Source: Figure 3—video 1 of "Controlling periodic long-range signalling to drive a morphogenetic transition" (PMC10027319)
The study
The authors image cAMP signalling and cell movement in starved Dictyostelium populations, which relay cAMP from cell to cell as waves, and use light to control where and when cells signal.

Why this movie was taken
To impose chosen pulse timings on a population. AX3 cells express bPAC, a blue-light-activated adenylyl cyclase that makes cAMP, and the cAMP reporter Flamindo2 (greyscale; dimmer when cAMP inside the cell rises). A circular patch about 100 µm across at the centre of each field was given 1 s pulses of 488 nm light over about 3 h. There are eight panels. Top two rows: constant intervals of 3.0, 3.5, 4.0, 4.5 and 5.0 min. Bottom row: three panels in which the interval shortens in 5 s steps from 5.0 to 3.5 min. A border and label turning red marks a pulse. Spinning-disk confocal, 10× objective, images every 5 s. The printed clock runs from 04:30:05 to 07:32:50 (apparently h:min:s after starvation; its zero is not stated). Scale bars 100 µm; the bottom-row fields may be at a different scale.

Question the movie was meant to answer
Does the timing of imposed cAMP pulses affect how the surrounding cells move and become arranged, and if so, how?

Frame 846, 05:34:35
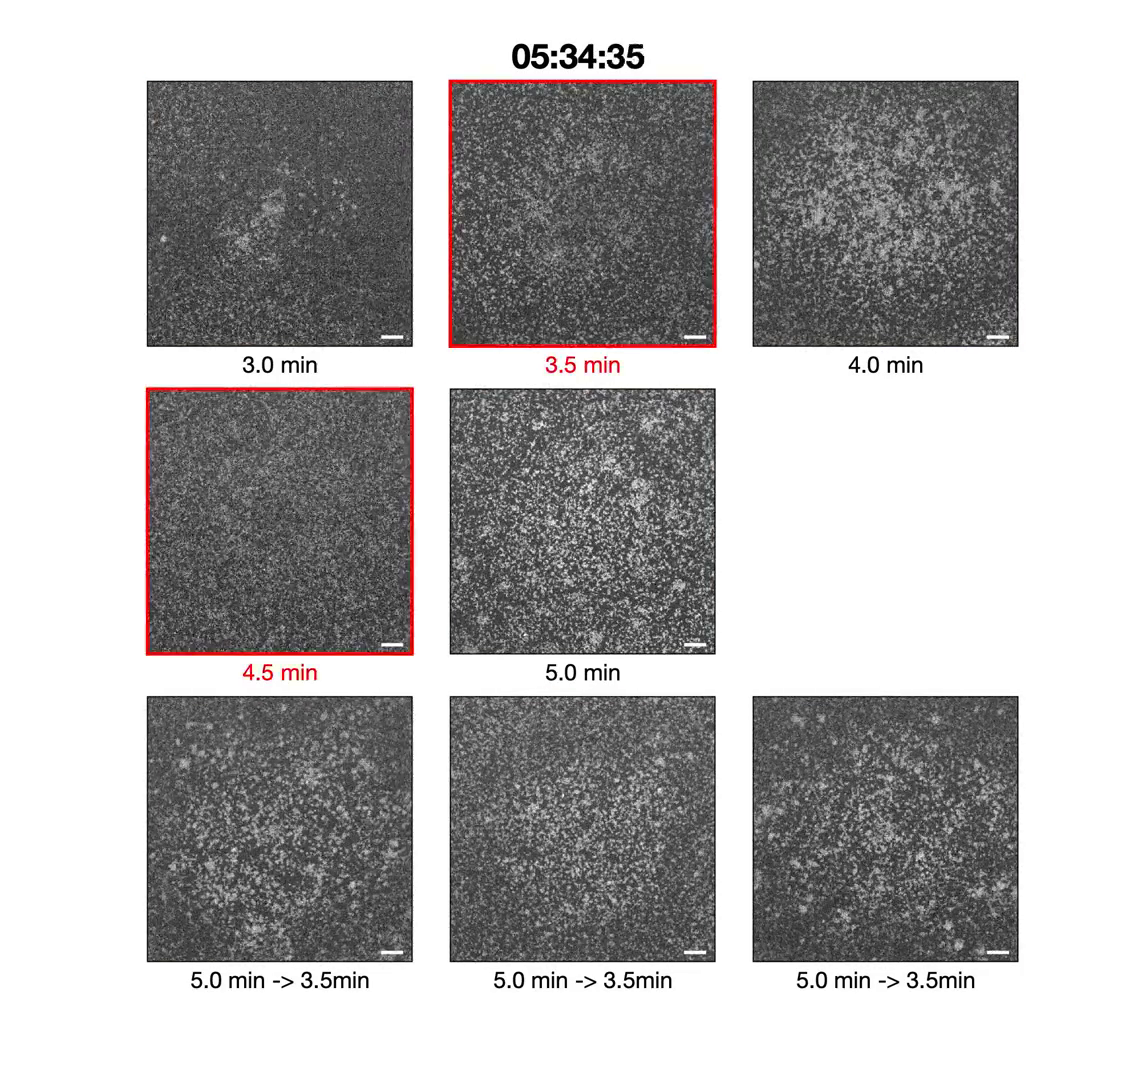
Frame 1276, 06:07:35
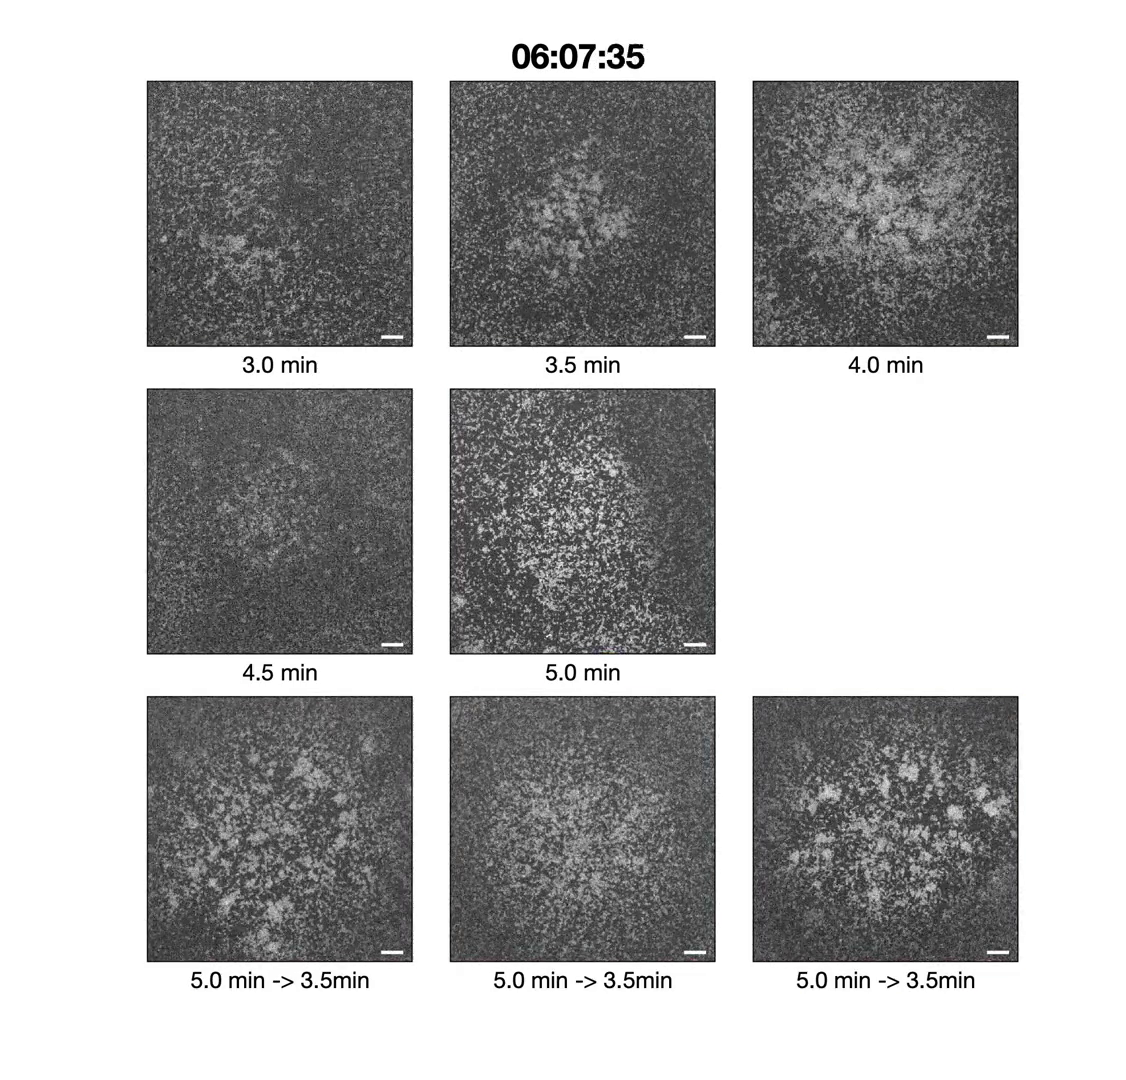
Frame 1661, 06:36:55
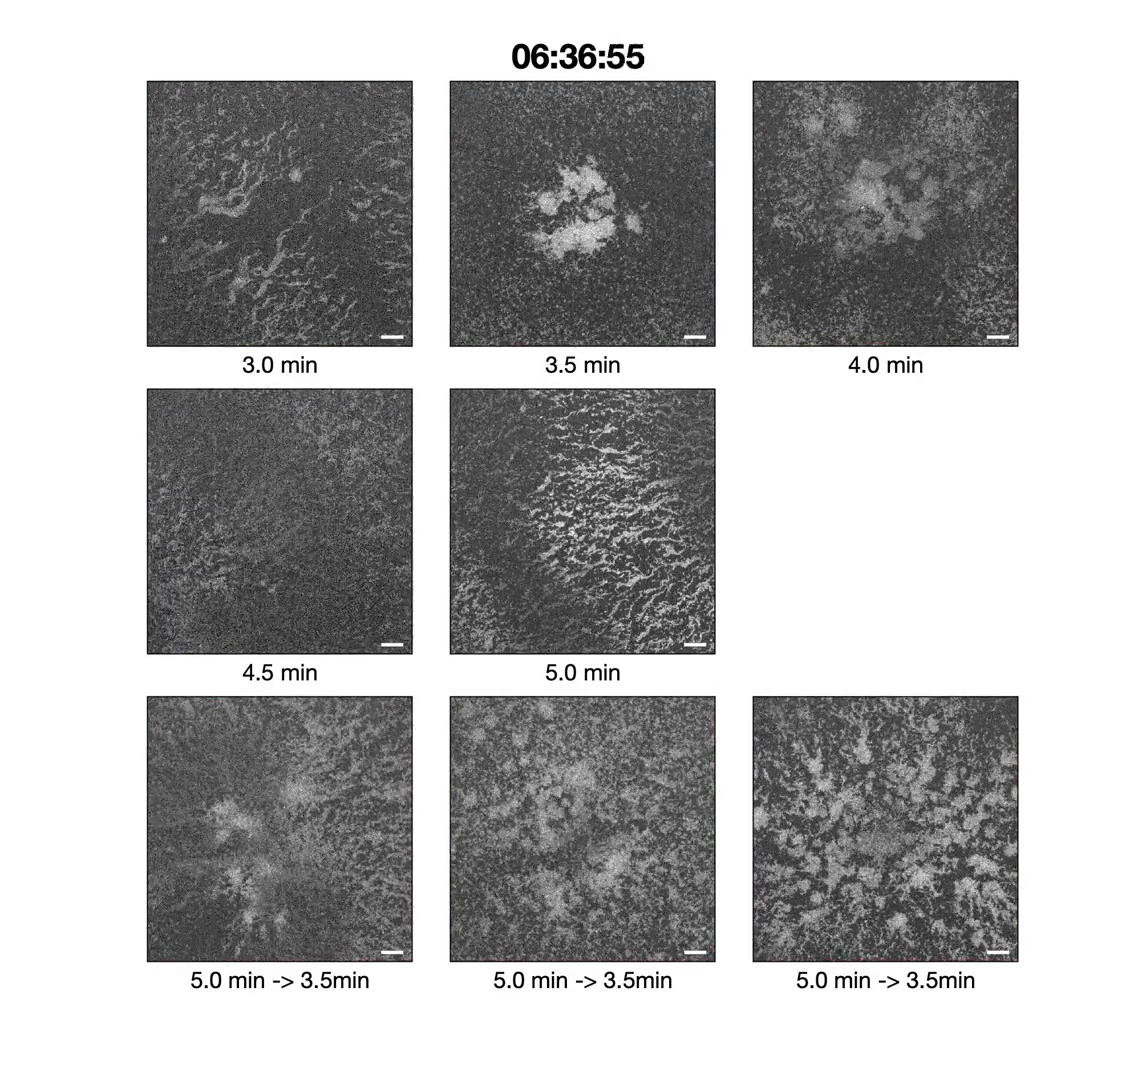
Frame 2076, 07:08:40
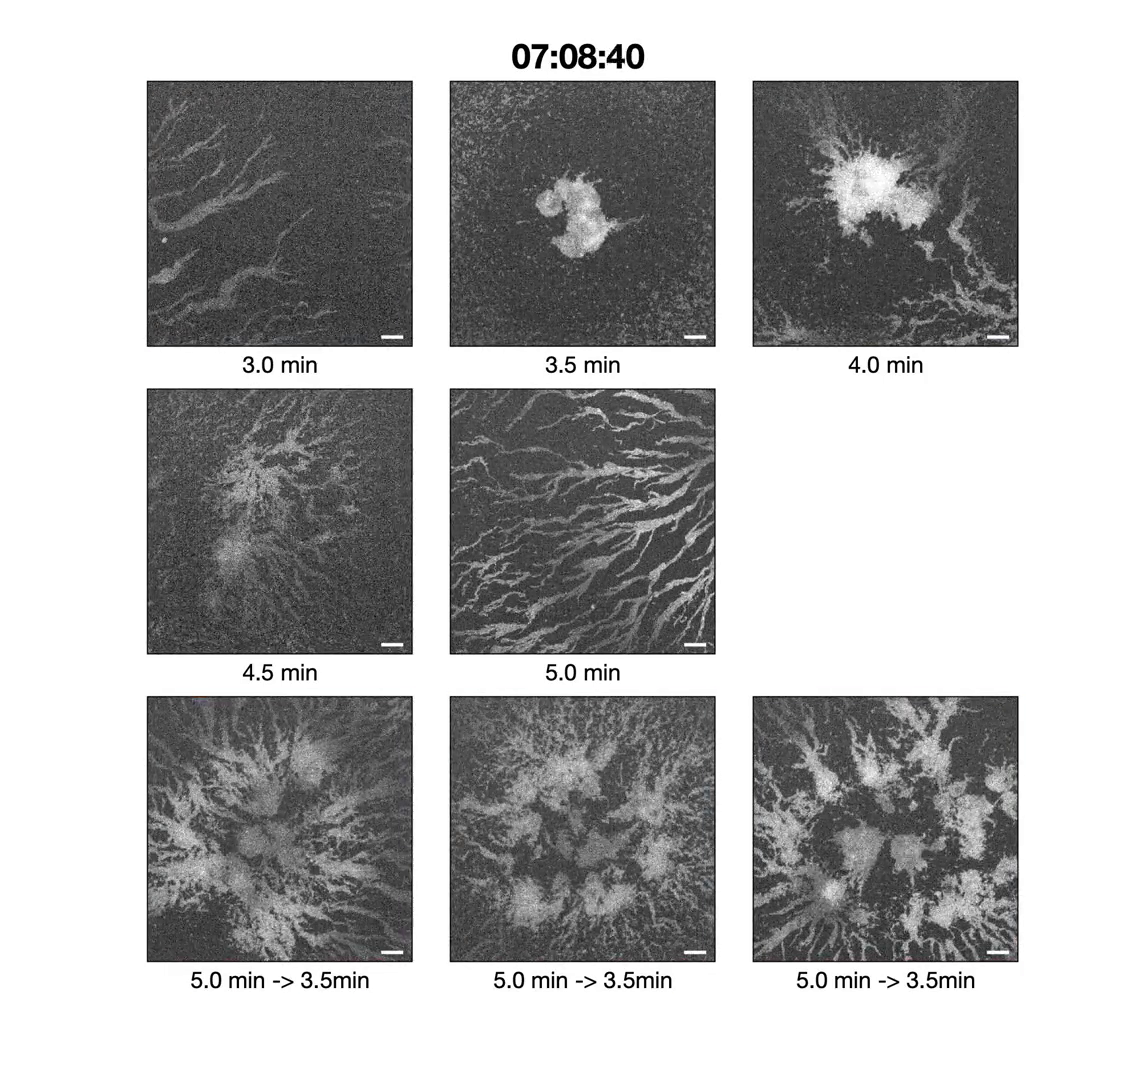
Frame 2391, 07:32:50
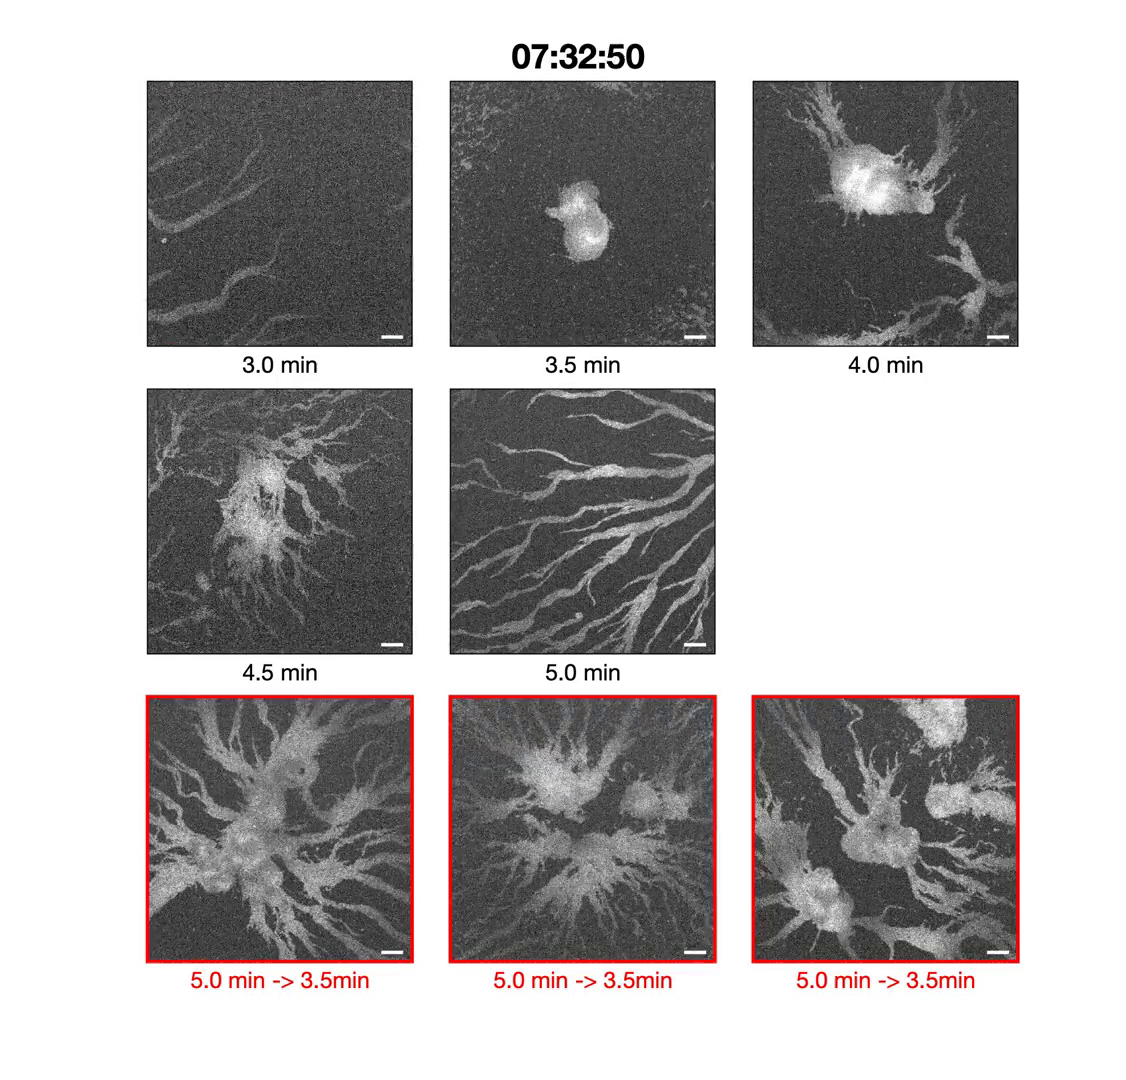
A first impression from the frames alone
The mound that escapes its light lies off the lit patch, while the mound that stays paced sits on it. Seen: in the kymograph through the 4.0 min field, the final bright mass lies clearly to one side of the field centre, so the centre falls near its lower margin. The 3.5 min mound is close to its field centre. The 4.0 min mound stops following its pulses and the 3.5 min mound still dims with each one. Inference: escape may be partly geometric. If cells gather off the patch, the light reaches only the mound edge or a few cells, so loss of control need not come from the 4.0 min interval being too slow. This is an alternative to the timing explanation in the notes. Position and intrinsic rhythm are confounded, with one field per interval.

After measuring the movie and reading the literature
Paced mound broke free before leaving its light
One slime-mould mound paced by light every 4 minutes did end up beside its lit spot, but it began firing ahead of the light while that spot, as best it can be located, was still mostly covered, and part of a mound sitting fully on its light also broke free.

Starving Dictyostelium cells gather toward whatever source sends cAMP waves. Here a small lit patch played that role, and the reader asked whether the 4.0 min mound stopped following the light because it had formed beside it. The decisive test, re-aiming the light, was never done, and no mask of the lit area is published, so patch position is assumed.

The final position is real. The 4.0 min mound ends 168 µm off centre, over about half of the presumed patch; the 3.5 min mound ends 33 µm off and covers all of it.

The order of events argues against position as the cause. Until about 6.7 h the 4.0 min mound dimmed with each pulse. Over the next five pulses its core fired 32, 18, 38, 58 and 86 s ahead of the light, while 82-95% of the patch was still covered; coverage fell to 55-67% only afterwards. This holds for three of four plausible patch positions. In the fourth, shifted by 40 µm each way, coverage falls alongside the drift, so geometry is unlikely but not excluded.

Full coverage was not needed for control. The 3.5 min field followed its light with 10-53% coverage by bright cells, and in the accelerating fields 13 of 15 mounds within 400 µm of the patch kept steady timing. Beyond 400 µm only 1 of 9 did, so distance does matter at larger range.

The contrast between the mounds is weaker than described. The 3.5 min patch responded to nine of nine late pulses, but the lower lobe of the same mound lost the pulse rhythm. Both mounds lost their common phase late, with best periods of 185-190 s. A single aggregate in the Figure 10 movie, with no pacing protocol described, beats near 200-220 s in most windows. A 240 s pulse is slower than that; 210 s is close.

The best reading is that the tissue's own rhythm outran the 4 min light, with drift off the patch perhaps hindering recapture. That is inferred from one field per interval. I looked for rotating waves inside the mounds and withdraw them as evidence, because scrambled data give as many apparent centres. A continuing local response in the 4.0 min patch is only suggestive: the fold is strong, but the jitter test fails.

The paper shows the positions without discussing them in the passages read. Its Figure 3C scores every late 4.0 min pulse as relayed, which does not match this mound unless other responses were counted. Shortening rhythms are known, as is the rule that pacing must beat a rotating wave.

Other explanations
1. Off-patch geometry starts the escape (reader's idea), about 0.12. For: offset 168 µm and 56% coverage late; one of four patch positions gives parallel coverage loss. Against: the other three do not; the 3.5 field was locked (median 0.69-0.73) with centred coverage of only 10-53% over seven pulses, and 22-37% or less at pulse 7433 in all three positions at threshold 112. Thresholding misses dim cells.
2. Geometry as a late helper that hinders recapture, about 0.4 as a contributor (not exclusive). For: locking falls with distance in the 4.0 mound and in the accelerating fields beyond 400 µm; the freed 3.5 lobe lies off the patch. Against: 13 of 15 mounds within 400 µm stay steady, though those fields were paced at 210 s, close to the natural rhythm.
3. Light response fails, about 0.07. Against: the 3.5 patch responds to the end (p = 0.001); the 4.0 patch evidence is only suggestive.
4. A neighbouring natural centre invades, about 0.1. Not excluded now that internal rotation is unproven.
5. Display, drift or timing artefact, below 0.03: the same measure finds strong locking earlier in the same fields.

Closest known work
Nearest: PMC10027319 (source, opened). Same movie; reports the shortening wave period and takeover of light-paced sites at unsuitable intervals. Left as new: stepwise firing ahead of the light in one 4.0 min mound, and loss of pacing in part of one 3.5 min mound.
PMC6478855 (opened): aggregation period falls to 2-3 min late, complex rhythms in mounds; no light pacing in the passages read.
PMC7691998 (opened, simulated heart tissue): pacing must be faster than a rotating wave to remove it; same principle, other tissue.
PMC6408547 (search abstract only): centre frequency depends on density in a Dictyostelium model.
PMC13097057 (search abstract only): brief optogenetic cAMP pulses in Dictyostelium, read out by GtaC.

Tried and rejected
Rotating waves as evidence: loop singularities occur late in both mounds and in fig10-video1 (positive control), but time-scrambled late data give similar counts (4.0: 28, 56, 25 loops against 26-45, 70-75, 48-85; 3.5: 13, 34, 36 against 9-42, 15-48, 19-44), so the claim was withdrawn. Earlier statement that off-patch mounds were paced out to 490 µm was narrowed: variance locking at 210 s does not exclude a 200-205 s natural rhythm, and per-pulse timing supports it only to about 400 µm. The drop-after-pulse score was unreliable late: it changed sign even in the locked patch. Literature searches found no optical pacing of mounds beyond the source.

